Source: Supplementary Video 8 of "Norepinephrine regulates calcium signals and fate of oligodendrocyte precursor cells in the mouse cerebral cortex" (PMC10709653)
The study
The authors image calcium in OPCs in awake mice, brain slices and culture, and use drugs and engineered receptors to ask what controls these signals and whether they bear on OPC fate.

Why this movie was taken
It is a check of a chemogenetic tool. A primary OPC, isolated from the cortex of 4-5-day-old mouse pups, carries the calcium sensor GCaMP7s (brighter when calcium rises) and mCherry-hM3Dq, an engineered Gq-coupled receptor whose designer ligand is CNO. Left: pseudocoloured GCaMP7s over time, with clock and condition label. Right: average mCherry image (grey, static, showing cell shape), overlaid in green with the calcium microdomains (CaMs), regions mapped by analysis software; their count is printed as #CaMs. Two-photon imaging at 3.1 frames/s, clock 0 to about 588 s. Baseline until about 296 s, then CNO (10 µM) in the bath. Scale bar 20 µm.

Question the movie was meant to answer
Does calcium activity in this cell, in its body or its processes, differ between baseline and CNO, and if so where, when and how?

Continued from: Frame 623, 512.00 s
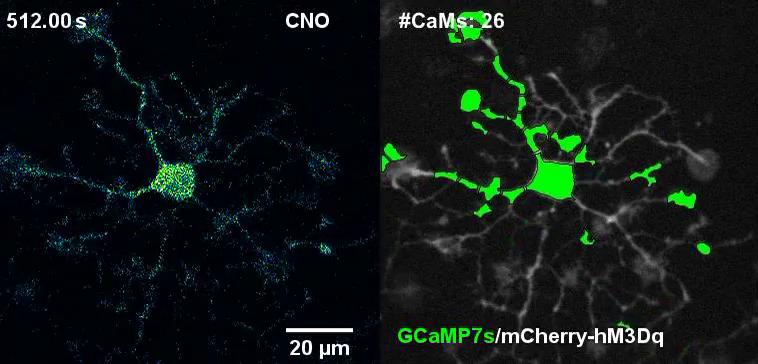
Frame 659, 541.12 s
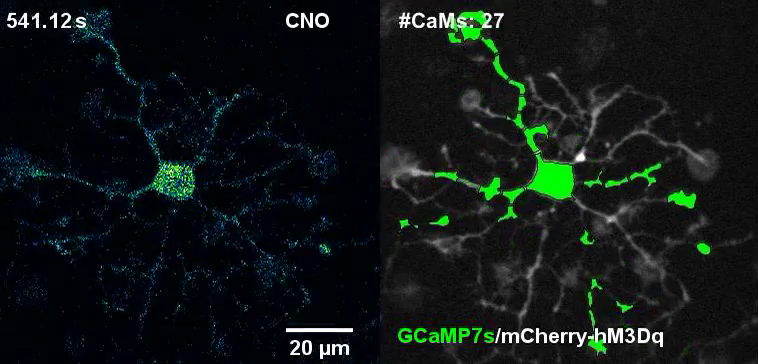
The OPC lets its soma sink towards baseline while its branches stay active under CNO. The soma remains mapped, but its GCaMP7s is only about 20% above baseline until 531 s and 10% by 541 s. GCaMP7s in the arbor as a whole is still 1.8–2 times baseline. About four minutes after the CNO label appeared, IP3 production and store refilling are therefore probably still under way in the processes, perhaps with calcium entry. The count varies between 19 and 30.

The right process is unmapped at 522 s, then rises along most of its length by 527–534 s to some of its highest levels while the soma stays flat and low. That is clear evidence that a branch can respond on its own. The distal upper-left process also peaks again near 541 s, keeping its interval of about 33 s, without a somatic rise. In human OPCs, muscarinic oscillations are slower, near 10 mHz [PMC9007940].

At the bottom of the arbor, a sheet and a separate twig site are active by 537 s, and stretches between them fill by 541 s. This could be local spread or later threshold crossing. The upper-left expansion's process ends by 531 s, but the expansion lasts until about 540 s, again outliving its process. The sheet above the soma ends by 522 s.

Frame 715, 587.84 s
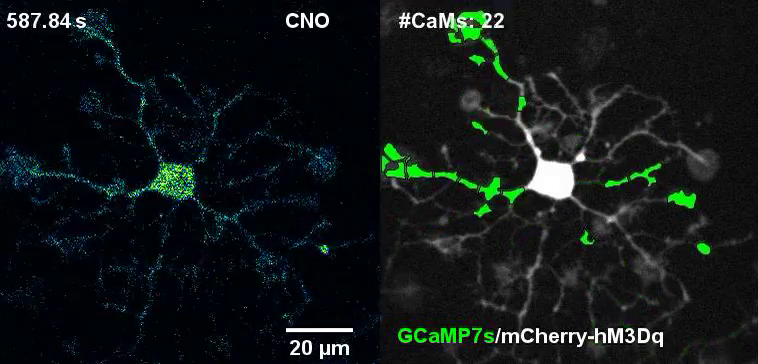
The OPC remains under CNO drive as the recording ends, but the activity is now almost entirely in its branches. The soma leaves the map after 559 s and its GCaMP7s is back at baseline by about 568 s, with only a slight rise, near 10%, by 588 s. The arbor outside it stays at 1.7–1.9 times baseline, including the lower-left and upper-right sheets, which the map never marks under CNO. The processes are thus far from rest, whatever the count says.

The upper-left expansion is active again from 551 to about 571 s, while most lower twigs lapse. In the left branch, domains reach the base of the terminal expansion by 573 s and more of it by 581 s. GCaMP7s then rises along the whole branch, inner process and expansion within a few seconds of each other, from about 580 s to the end, so the mapped outward order does not show calcium travelling outward.

Overall, baseline activity was local and confined to processes, whereas CNO brought a lasting rise throughout most of the arbor after about 45–75 s, with repeated surges in branches and, at times, the soma. The final count of 22 is within baseline, so extent and persistence distinguish the response better. Gq-driven store release is the likely cause, but one cell without a vehicle control cannot prove it.

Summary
This cultured OPC behaves as semi-independent calcium compartments that Gq signalling can bring into wider activity. Before CNO (0–295 s), small events switched on and off in twigs, processes and terminal sheets, often at reused sites. The clearest filled the upper-right sheet and about 20 µm of its process near 126–140 s, reaching the part nearest the soma some 5 s after the tip. Counts ranged from 0 to 25, with lulls near 226 and 275 s, and the soma was never mapped. Process-only, soma-sparing transients are also known in cultured rat oligodendrocytes, where they need store-operated entry and store release [PMC7438061].

The map stayed nearly empty from 295 to 335 s. GCaMP7s then rose branch by branch: lower process and lower-left sheet from about 339–345 s, upper-right branch near 357 s, upper-left and right processes by about 365 s, then the soma from about 370 s and the left process near 380 s. The count peaked at 45 at 388 s. Arbor GCaMP7s reached about twice baseline and stayed 1.7–2.1 times baseline to the end. The soma peaked near 409, 466 and 501 s, was at baseline near 440 s and again by 568 s. The distal upper-left process peaked about every 33 s (376 to 541 s), with and without the soma. IP3-driven store release, renewed by refilling and perhaps calcium entry, is the likely mechanism; the movie does not identify the calcium source.

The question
Yes, activity in this cell differs between conditions. Baseline events were local and confined to processes (0, 128.64 and 272 s). Under CNO, starting about 45 s after the label in lower branches and about 75 s after it in the soma, GCaMP7s rose in most of the arbor and stayed raised, with superimposed surges (353, 378, 409, 443, 466, 476, 501 and 541 s). The response began in the processes; the soma joined later and returned to baseline while branches remained active (440 and 568–588 s). Count alone is weaker evidence: values overlap, splitting of continuous processes inflates them, and whole sheets that stayed bright under CNO were never mapped. Brightness values are approximate because they come from a pseudocoloured display. The movie clearly answers whether, where and when activity differs, but only partly how: one cell, with no vehicle or receptor-negative control, cannot prove that hM3Dq caused it.

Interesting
1. Terminal sheets tend to outlast their processes by a few seconds, at baseline (140–155 and 240–262 s) and in several CNO surges. Direction may change with the drive: in the upper-left branch the expansion rose about 1 s before its process in the drug-free event (240 s), but 1–3 s after it in four CNO surges (378, 413, 479 and 520 s). Spontaneous events may start at tips, whereas Gq activation may recruit the process first. Confidence is moderate for the outlasting and low to moderate for the reversal, with a single baseline event. Faster line scans along this branch and size-matched regions would test both.

2. The distal upper-left process surges about every 33 s under continuous CNO, suggesting cycles of release and refilling. Human OPCs oscillate more slowly, near 10 mHz, with Gq agonists, and use store-operated entry [PMC9007940]. Confidence is high for the repeated surges and low for the mechanism. Removing external calcium, emptying stores with thapsigargin or blocking phospholipase C would separate the sources; a dye in the bath would show how much of the delay is CNO delivery.

3. Branches and soma are only loosely coupled: the upper-left process surged at 443 and 541 s without the soma, and the right process rose strongly at 527–534 s beside a flat, low soma, whereas soma and upper-left process rose together at 409 and 501 s. Local receptors, stores or clearance could explain this. Confidence is moderate. Uncaging IP3 in one branch, with faster imaging, would test how far calcium spreads.

